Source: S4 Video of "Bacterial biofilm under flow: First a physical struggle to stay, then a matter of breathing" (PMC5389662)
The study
The authors grow E. coli biofilms in small PDMS-on-glass channels of five different heights, all at the same flow rate of medium, to ask how flow, through mechanical stress and through transport of molecules, affects biofilm development.

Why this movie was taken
It is one of five matching movies, one per channel height; this one is the 350 μm-high channel (1 mm wide, 30 mm long). The strain is TG1 carrying the F' tet conjugation plasmid. Cells were injected, left to settle for 1 h 30, then M63B1 glucose medium was pushed through at 1 ml/h and 37°C. Brightfield, 20x objective, no fluorescent marker; biomass attenuates the light, so darker means more material. Single panel. The right edge of the picture is the right edge of the channel, and the centre of the channel lies towards the left; flow runs along the channel, parallel to that edge. Field about 330 x 430 μm, no scale bar. One frame every 5 min for about 20 h, starting when imaging started.

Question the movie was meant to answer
Where and when does biomass build up across the channel at this height, and how does its distribution change over time?

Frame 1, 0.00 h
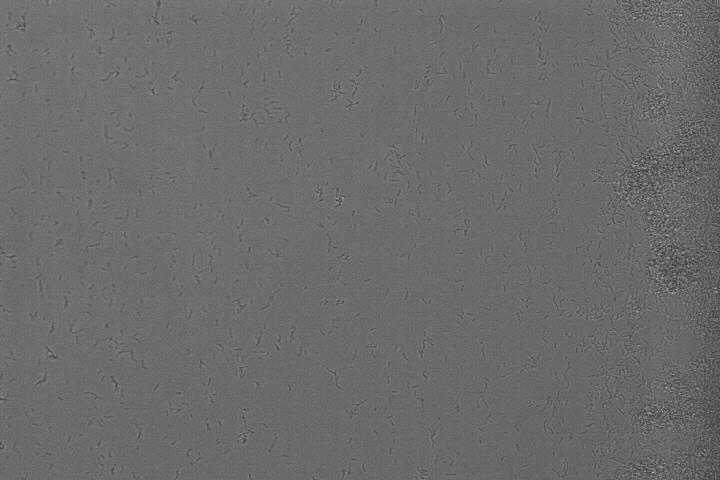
E. coli TG1 is starting a biofilm on the floor of a flow channel. In other work, the pili encoded by F-type plasmids hold cells to surfaces and to one another, and attached cells then divide and embed themselves in matrix. At 1 ml/h, medium should cross this channel in well under a minute, far faster than E. coli divides, so lasting biomass must come from cells that stay attached. Flow brings glucose and oxygen and carries away waste and loose cells, but also drags on the biofilm. At a fixed flow rate, a taller channel has slower flow and weaker wall shear; I estimate roughly 0.01 Pa here. The experiment asks how that balance shapes growth across the width.

Colonization is early and already uneven. Toward the channel centre, cells sit on the surface as single rods, pairs and small branching clusters, with bare surface between them. Beside the side wall, cells form a crowded band with dense, granular clumps, though the wall itself may contribute some of the darkening. Flow is slowest in that corner, so cells probably collected or were retained there during settling and start-up; one frame cannot separate this from faster local growth. The sparse cells still absorb almost no light, so there is no thick biofilm over the open floor yet.

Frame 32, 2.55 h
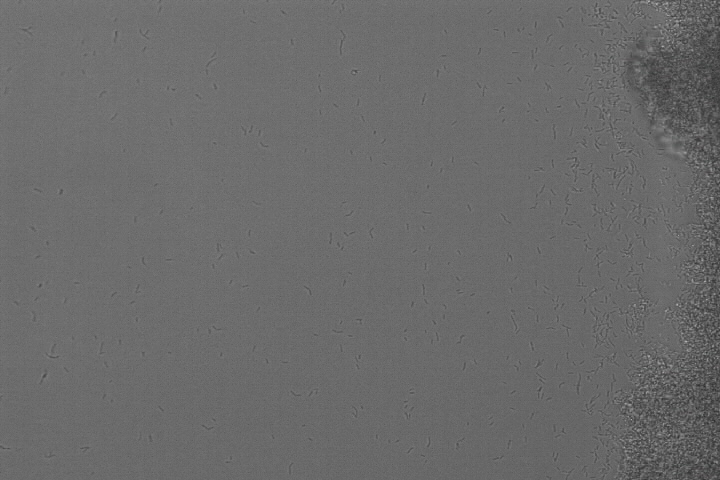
The E. coli at the side wall are building biofilm as a cohesive mat, and part of that mat has just given way. For 2.2 h the clumps there thickened, spread a little into the channel and merged, so growth or capture outpaced loss in this slow-flow corner. Then, between 2.22 and 2.30 h, the largest merged clump left its place, exposing almost bare floor next to the wall. A dense, rounded mass with a blurred edge appeared at once farther along the wall. It is probably the same biofilm, peeled up and pushed or folded along by flow: the light absorption gained there is about half of what the old site lost, so the rest may have washed away. A piece from elsewhere could also have lodged there. Loss as one sheet suggests that cells hold each other, perhaps through F pili, more tightly than they hold the floor.

On the open floor, cells are removed in sudden steps rather than by steady leakage. Their number falls by more than half within five minutes at 0.49 h, regains about a third by 2.2 h, and halves again in the same five minutes in which the mat shifts; most small tangles go both times. That coincidence suggests brief flow surges, though nothing in the movie records flow.

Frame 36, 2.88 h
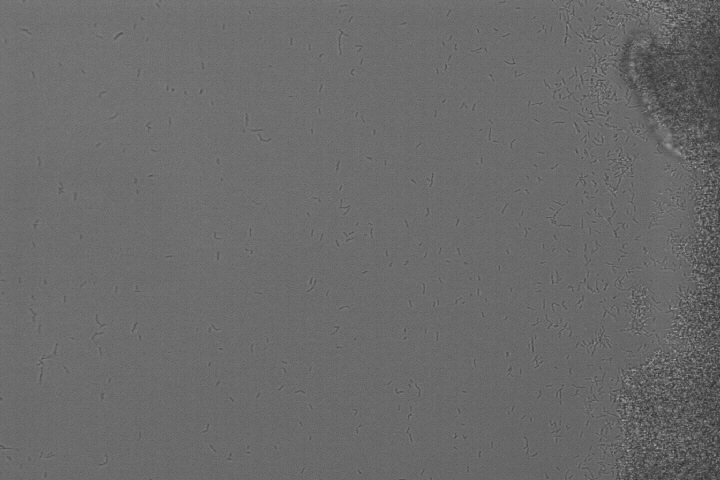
The displaced biofilm has come to rest and is holding together. Over these 20 minutes the dense mass stays against the wall in the same place, while its ragged margin becomes smoother and more continuous and it absorbs roughly a fifth more light. Its cells may be dividing, packing together or being pressed into shape by flow, and its blurred rim suggests it stands above the floor. Holding position under steady flow implies that part of it is still anchored, perhaps to the side wall.

The stripped floor is only starting to refill: loose, granular patches fringe the wall, but much of the gap remains open. Just outside it, rods regroup into small tangles. Many of these shift or dissolve between frames, but two hold their places: one off the end of the mass and one near the attached lobe. Five minutes is far shorter than a typical division time in glucose minimal medium, so the loose cells are moving, attaching and detaching faster than they multiply.

Toward the channel centre, a few rods and clusters persist while many others are replaced, with at most a slight net gain. This supports rapid turnover on the open floor.

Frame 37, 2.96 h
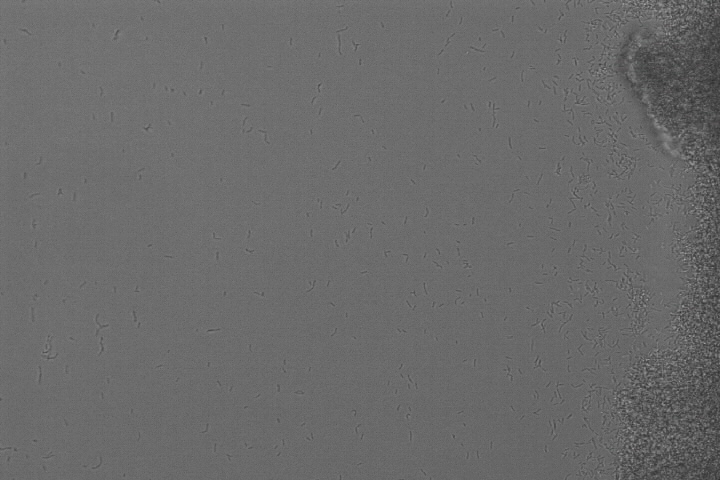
The biofilm is in a quiet spell, with no further detachment in these five minutes. The displaced mass stays against the wall with almost the same outline, so it appears to be anchored firmly enough to withstand the present drag. The stripped floor beside it remains largely open, with only loose fringes of cells. One frame interval is too short for division to refill it, so any quick filling would have to come from capture or from creep of neighbouring biofilm.

Outside the gap, many single rods change position, but several tangles keep their places, including the compact one just off the end of the mass. Some pairs and small clusters toward the channel centre also persist while single cells around them are replaced. Cells that hold each other probably share more anchor points, perhaps through F pili, and so resist removal better; alternatively, groups may simply form where the first cells were already firmly attached.

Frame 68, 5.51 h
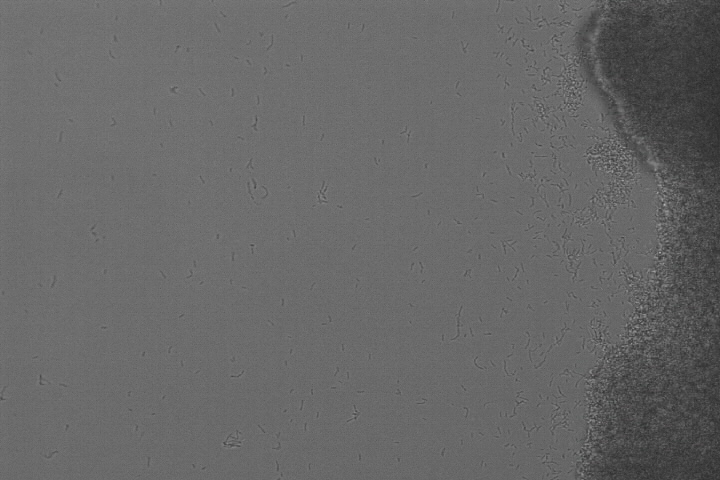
The wall biofilm has switched from breaking apart to steady growth, and no further sheet is seen to leave over these 2.5 hours. The displaced mass darkens and its rim advances roughly 30 µm into the channel, somewhat faster in the second half. That pattern suggests cells dividing throughout the mass and pushing its edge outward, so the piece was alive and well fed after being moved; capture of passing cells may add to it. The attached lobe farther along the wall also darkens and widens, and the thinner biofilm between them thickens, so the stripped floor is narrowing slowly from its edges, as creep by growth would predict.

Just off the mass, neighbouring tangles fill in and merge into a compact colony that the rim has almost reached. A nearly cell-free strip still separates it from the wall biofilm. Toward the centre, cells and tangles increase slightly until about 4.1 h, then nearly half of the objects and most tangles vanish within five minutes at 4.20 h, and numbers recover only partly. The floor therefore stays sparse because sudden losses, perhaps from flow surges, undo its gains, while the wall biofilm rides through the same moment undisturbed.

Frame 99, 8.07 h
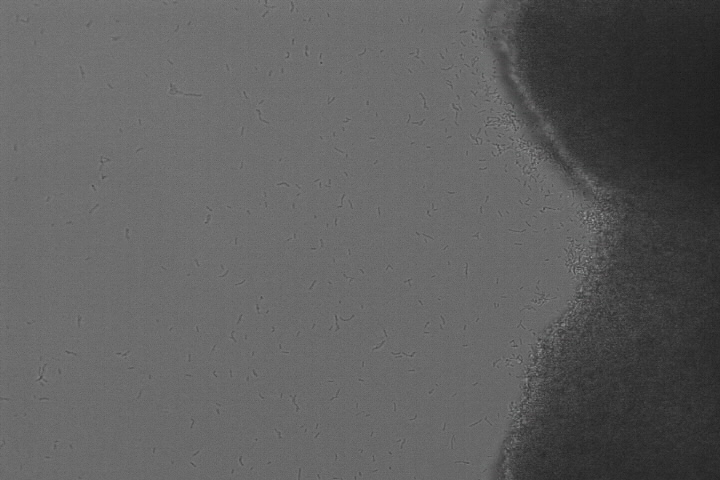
The wall biofilm is now in sustained expansion and has become one continuous body. The mass and the attached lobe each push about 50 µm farther into the channel, quickening gently from near 20 to about 24 µm per hour, while the thinner stretch between them advances somewhat less and darkens strongly. All this fits division in material that stays attached, so growth exceeds erosion, and no sheet is seen to leave. Opacity hides where in the biofilm the dividing cells lie.

The rim reached the compact colony just off the mass within half an hour and largely covered it by 6.3 h. Smaller clusters beside the thin stretch were incorporated later, so floor colonies add to the biofilm, but minor ones. The lobe's edge is starting to blur as the mass's does, suggesting that it too is rising above the floor. Toward the centre, the floor is stripped again: about a third of its objects and nearly all its tangles vanish within five minutes at 6.26 h, then numbers recover to slightly above their earlier level. The wall front does not pause, so biomass reaches the open floor mainly by lateral spread from the wall.

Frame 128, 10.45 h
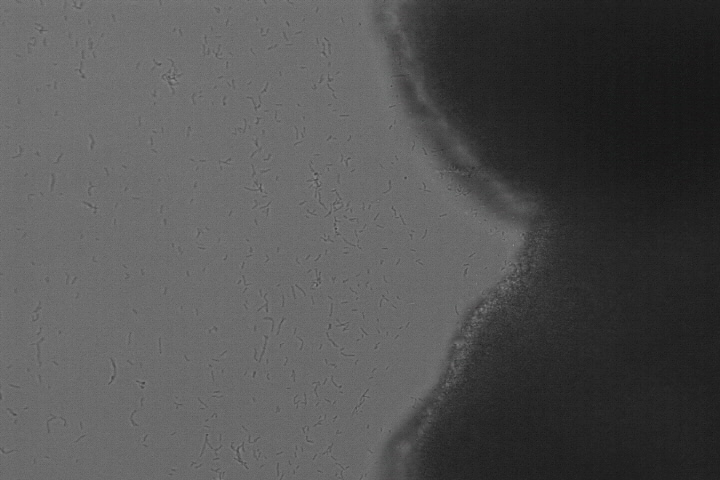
The wall biofilm is expanding faster and remains cohesive, with no sheet seen to leave. The mass and the lobe each advance about 65 µm, near 27 µm per hour and quite steadily, while the stretch between them gains roughly 45-50 µm, so the notch deepens. The front now moves faster as the biofilm widens, which argues against growth in only a thin outer layer; division probably continues through a deeper zone, though capture of passing cells could contribute.

The fringe of tangles beside the mass disappears by about 8.9 h as the rim reaches it, so its cells were probably overgrown, though some may have left. Widening, blurred margins, now including the lobe's, support growth well above the floor.

On the open floor, rods and small tangles nearly double, the first clear net gain there, and this time no abrupt loss interrupts it. Cells shed from biofilm upstream could supply them, as could local division, but this layer still absorbs little light, so nearly all visible biomass remains at the wall.

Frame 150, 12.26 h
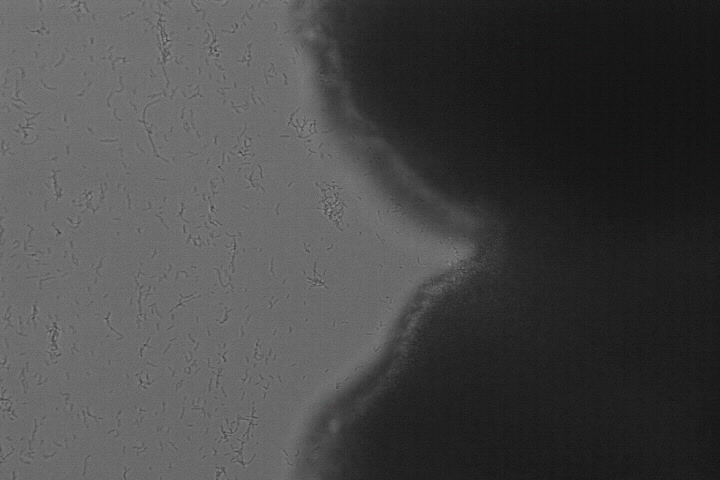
The wall biofilm keeps invading the open channel, but its front no longer accelerates. The mass and lobe each advance about 50 µm at a steady rate near 30 µm per hour, as in the last interval, and no sheet is seen to leave. A constant front speed fits an active outer zone of limited depth, perhaps set by oxygen or glucose supply, so my earlier argument against an outer growth layer was too strong. Rising erosion could also cap the speed, because the narrowed passage should carry faster flow. The notch advances more slowly, about 30 µm, and deepens. A few sharp rods show through the blurred rim of the mass, suggesting that the front partly overhangs the floor.

Net gain on the open floor is now clearer. Near the mass, scattered rods gather by 11.4 h into a loose cluster that persists and becomes a compact microcolony, probably through division plus capture. Elsewhere, chains and tangles multiply, many drawn out along the flow, but they still absorb little light.

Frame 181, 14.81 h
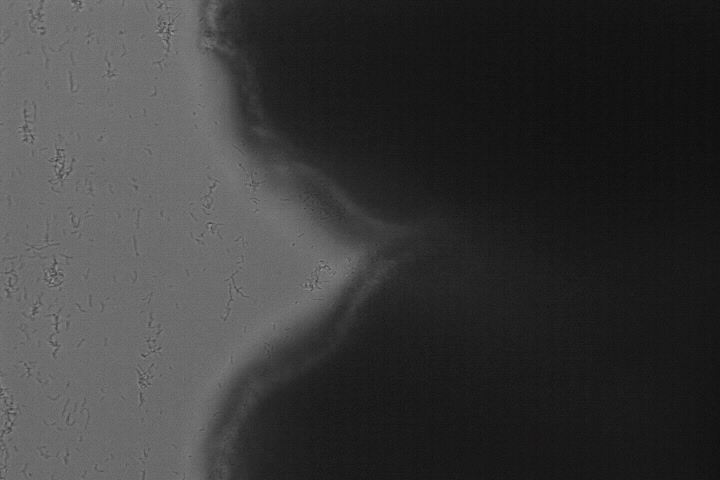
The wall biofilm is still advancing as a cohesive body, but its leading edges have slowed and the notch between them is filling. The mass and lobe each gain nearly 60 µm, or 20-25 µm per hour instead of about 27. Rising shear in the narrowed passage or limited nutrient supply could explain this. The notch gains a little more, about 65 µm at a steady 26 µm per hour, as the facing flanks converge, so it no longer deepens and becomes slightly shallower.

The microcolony near the mass strengthens the case for overhang. The blurred rim reaches it by about 13.5 h, yet its cells stay sharp and in place beneath the rim at 14.8 h. Biofilm is therefore spreading above the floor, trapping floor colonies rather than pushing them aside.

On the open floor, cells keep increasing until about 14 h, then fall back close to their 12.3 h number, and they become sparse beside the advancing front, while compact clusters persist. The earlier gain has thus stalled rather than simply reversed. Faster flow may be removing loosely held cells, while grouped cells resist.

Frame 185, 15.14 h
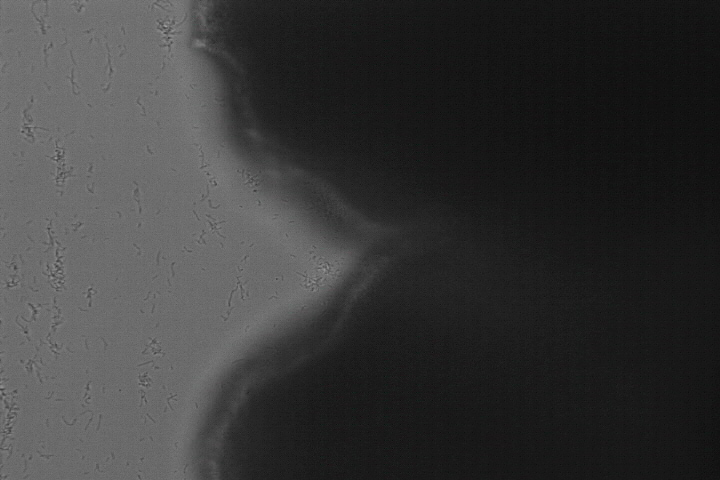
The wall biofilm is still advancing as one attached body, with no detachment. The mass and lobe each gain roughly 6-8 µm in 20 minutes, close to their recent 20-25 µm per hour, so growth continues to outpace erosion. The microcolony under the mass's rim stays in place but becomes harder to see, as expected if the overhanging biofilm is spreading or thickening above it.

In the notch, a loose, open cluster of cells rearranges and becomes a denser, broader patch. It fills in faster than division alone would readily explain, so its cells are probably capturing passing rods, perhaps helped by slower flow between the two bulges. Farther out, a branched chain keeps one end in place while its other end folds and re-extends. It is probably held by only a few anchors, showing how cells can remain linked while parts of a group move freely. The open floor otherwise shows turnover without clear net gain.

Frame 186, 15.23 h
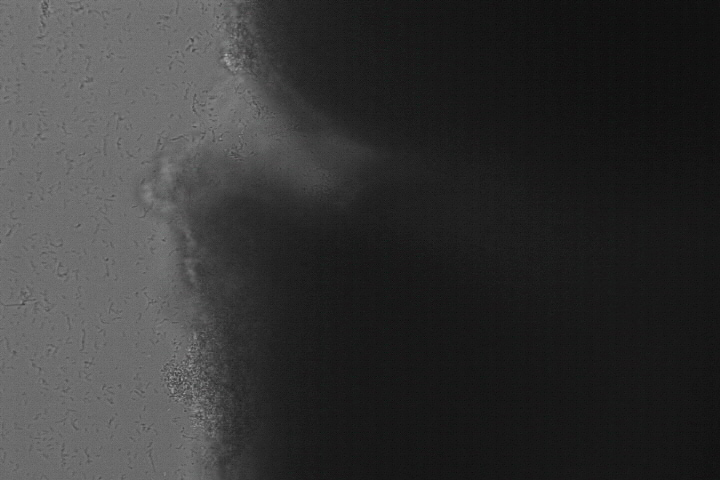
The wall biofilm has abruptly rearranged, ending its long, quiet expansion. Biomass continuous with the lobe now covers most of the former notch, hiding the floor cluster there, and its ragged shoulder juts 50-100 µm farther into the channel than the notch's margin did. Meanwhile, the mass's front has retreated by about 25 µm and the lobe's crest by about 10 µm. At 20-25 µm per hour, growth could account for only about 2 µm in five minutes, so this is mechanical: attached biofilm has probably been sheared, folded or partly torn, or a drifting piece has lodged against it. The remaining cleft lies against the mass, as if lobe material had slid along the wall, the same direction in which the first sheet appeared to move. The smooth, blurred rims have given way in places to granular, in-focus edges, suggesting that overhanging material was lost or pressed onto the floor.

Across the open floor, most large tangles have gone and single rods and short chains have more than doubled. This probably reflects a wider disturbance, perhaps a flow surge or sloughing upstream that scoured the floor and reseeded it. Grouped cells therefore resist only ordinary drag. Unlike the earlier scouring steps, this one left more cells on the floor than before.

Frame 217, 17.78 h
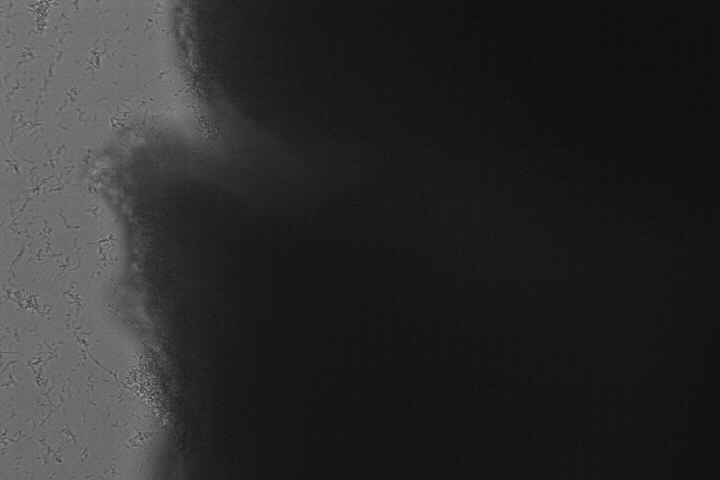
The wall biofilm has healed its rearrangement and resumed growing, but more slowly, with no further sheet seen to leave. The mass, the displaced shoulder and the lobe each advance about 35-40 µm, near 14 µm per hour and fairly steadily, compared with 20-25 before. The shoulder holds its form as it advances, so it is firmly attached and probably alive, like the first displaced piece. The slower front could reflect erosion by faster flow in the narrowed channel, tighter nutrient supply, or loss of active outer cells in the disturbance.

The gap between mass and shoulder narrows and darkens as both sides grow inward. Rods gather there into branched clusters by about 16.5 h, then are overtaken by the mass's rim, so capture helps seal the cleft.

From about 17.3 h, the granular colony on the lobe's edge sends a thin thread into the open channel. It reaches roughly 40 µm and carries rods by the last frame, resembling a small biofilm streamer, probably cells held by matrix and drawn out by flow. On the floor, the new rods become denser tangles and chains as single rods drop by nearly half, so surviving or newly settled cells recolonize within hours, though this layer remains thin.

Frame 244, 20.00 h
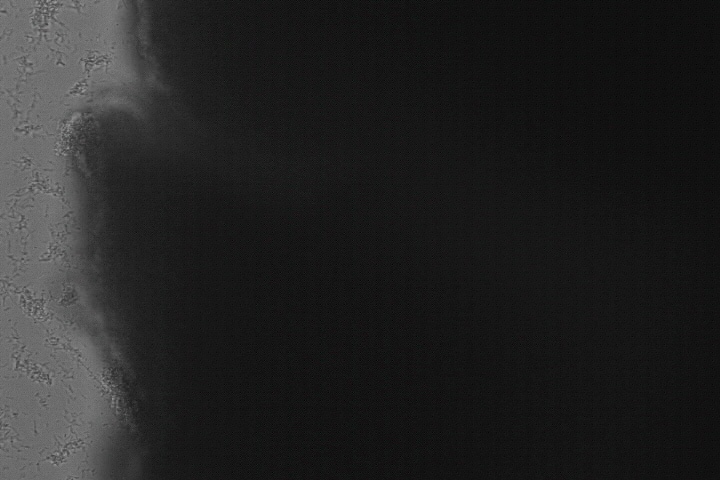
The wall biofilm is closing its last wound while still expanding as one attached body, with no sheet seen to leave. Most of its front gains about 30 µm, near 13 µm per hour and fairly steady. The speed has not recovered although the margin has healed, which weakens my idea that lost outer cells caused the slowdown. Erosion or limited nutrient supply remains plausible.

The cleft narrows and darkens until a shallow notch remains, as growth from both flanks would predict. The shoulder's tip advances less outward but also creeps along the wall toward the mass, and its loose cells pack into a dense granular cluster, probably through division plus capture. The thread from the lobe's edge stays in place, lengthens to at least 70-80 µm and becomes lined with cell clumps, so it offers floor cells an anchor out in the channel.

On the open floor, tangles become larger, compact, persistent clusters while single rods stay about as numerous, so the added biomass goes mainly into groups, through retention, division or capture. After 20 h, biomass fills most of this field from the wall, leaving only thin colonization toward the centre. The interior is now too opaque to report thickness.

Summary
E. coli gained biomass where attachment, division and capture outpaced removal by flow. At 0 h cells were already crowded beside the side wall, where flow is slowest, while the open floor held sparse rods. The wall cells formed a cohesive mat. Between 2.22 and 2.30 h its largest clump left its place, exposing floor, and a dense mass appeared farther along the wall, probably the same material. From about 3 h that mass and a neighbouring lobe grew, merged by 8 h and advanced into the channel, fastest (about 27 µm per hour) between 8 and 12 h, then at 20-25. Their blurred rims, passing over floor cells that stayed in focus, suggest growth above the floor. Meanwhile the floor was stripped abruptly at 0.49, 2.30, 4.20 and 6.26 h, each time losing a third to more than half of its cells and groups within five minutes; net gain began only when these losses stopped. At 15.23 h the biofilm abruptly rearranged while the floor population was largely replaced. The front then advanced at about 13-14 µm per hour, perhaps limited by erosion or nutrients, and a thread of cells extended from its edge.

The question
The movie answers this partly. In this field, biomass builds first and mostly at the side wall (0.00 and 2.96 h), then spreads inward: the front lies roughly 115-205 µm from the wall at 10.45 h, 220-315 µm at 15.14 h and 350-390 µm at 20.00 h. The distribution therefore changes from a narrow, patchy band to a broad wall-attached body, interrupted by displacements at 2.30 and 15.23 h. The floor toward the centre stays thinly colonized. The companion movies suggest that this pattern depends on height: in the 500 µm and taller channels, biofilm starts across the floor and covers nearly the whole field by 10 h, whereas in the 250 µm channel the floor is almost bare and a wall front reaches only about 270-300 µm by 20 h. Weaker wall shear in taller channels could explain this, but different initial retention or supply could too, with one movie per height. The field also shows one wall and stops short of the midline, and opacity hides thickness and height after about 10 h.

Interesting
1. The displaced mass stays beside the wall and then grows (2.96-10.45 h). Detachment may move living biofilm to new sites rather than lose it. I am confident that it grew, less so of its origin: it absorbs about half of what the old site lost. Time-lapse every few seconds during detachment, with strains lacking F pili, would test the origin and the role of pili.

2. Floor cells vanish in steps about two hours apart until 6.26 h, and one step coincides with the mat's shift. Small clusters outlast single rods between steps but are lost in them, so brief surges, not steady drag, may keep the floor bare. The steps are clear, the cause is a guess; no similar early step appears in the taller-channel movies. Recording pressure or bead speed continuously, and imposing known pulses, would test it.

3. The front speeds up, then slows, and does not recover after 15.23 h although its margin heals. Narrowing may raise shear until erosion balances growth, or supply may limit growth. The slowing is clear, the cause is not. Tracking beads for local velocity, counting cells in the effluent, and raising glucose or oxygen at the same flow would distinguish these.

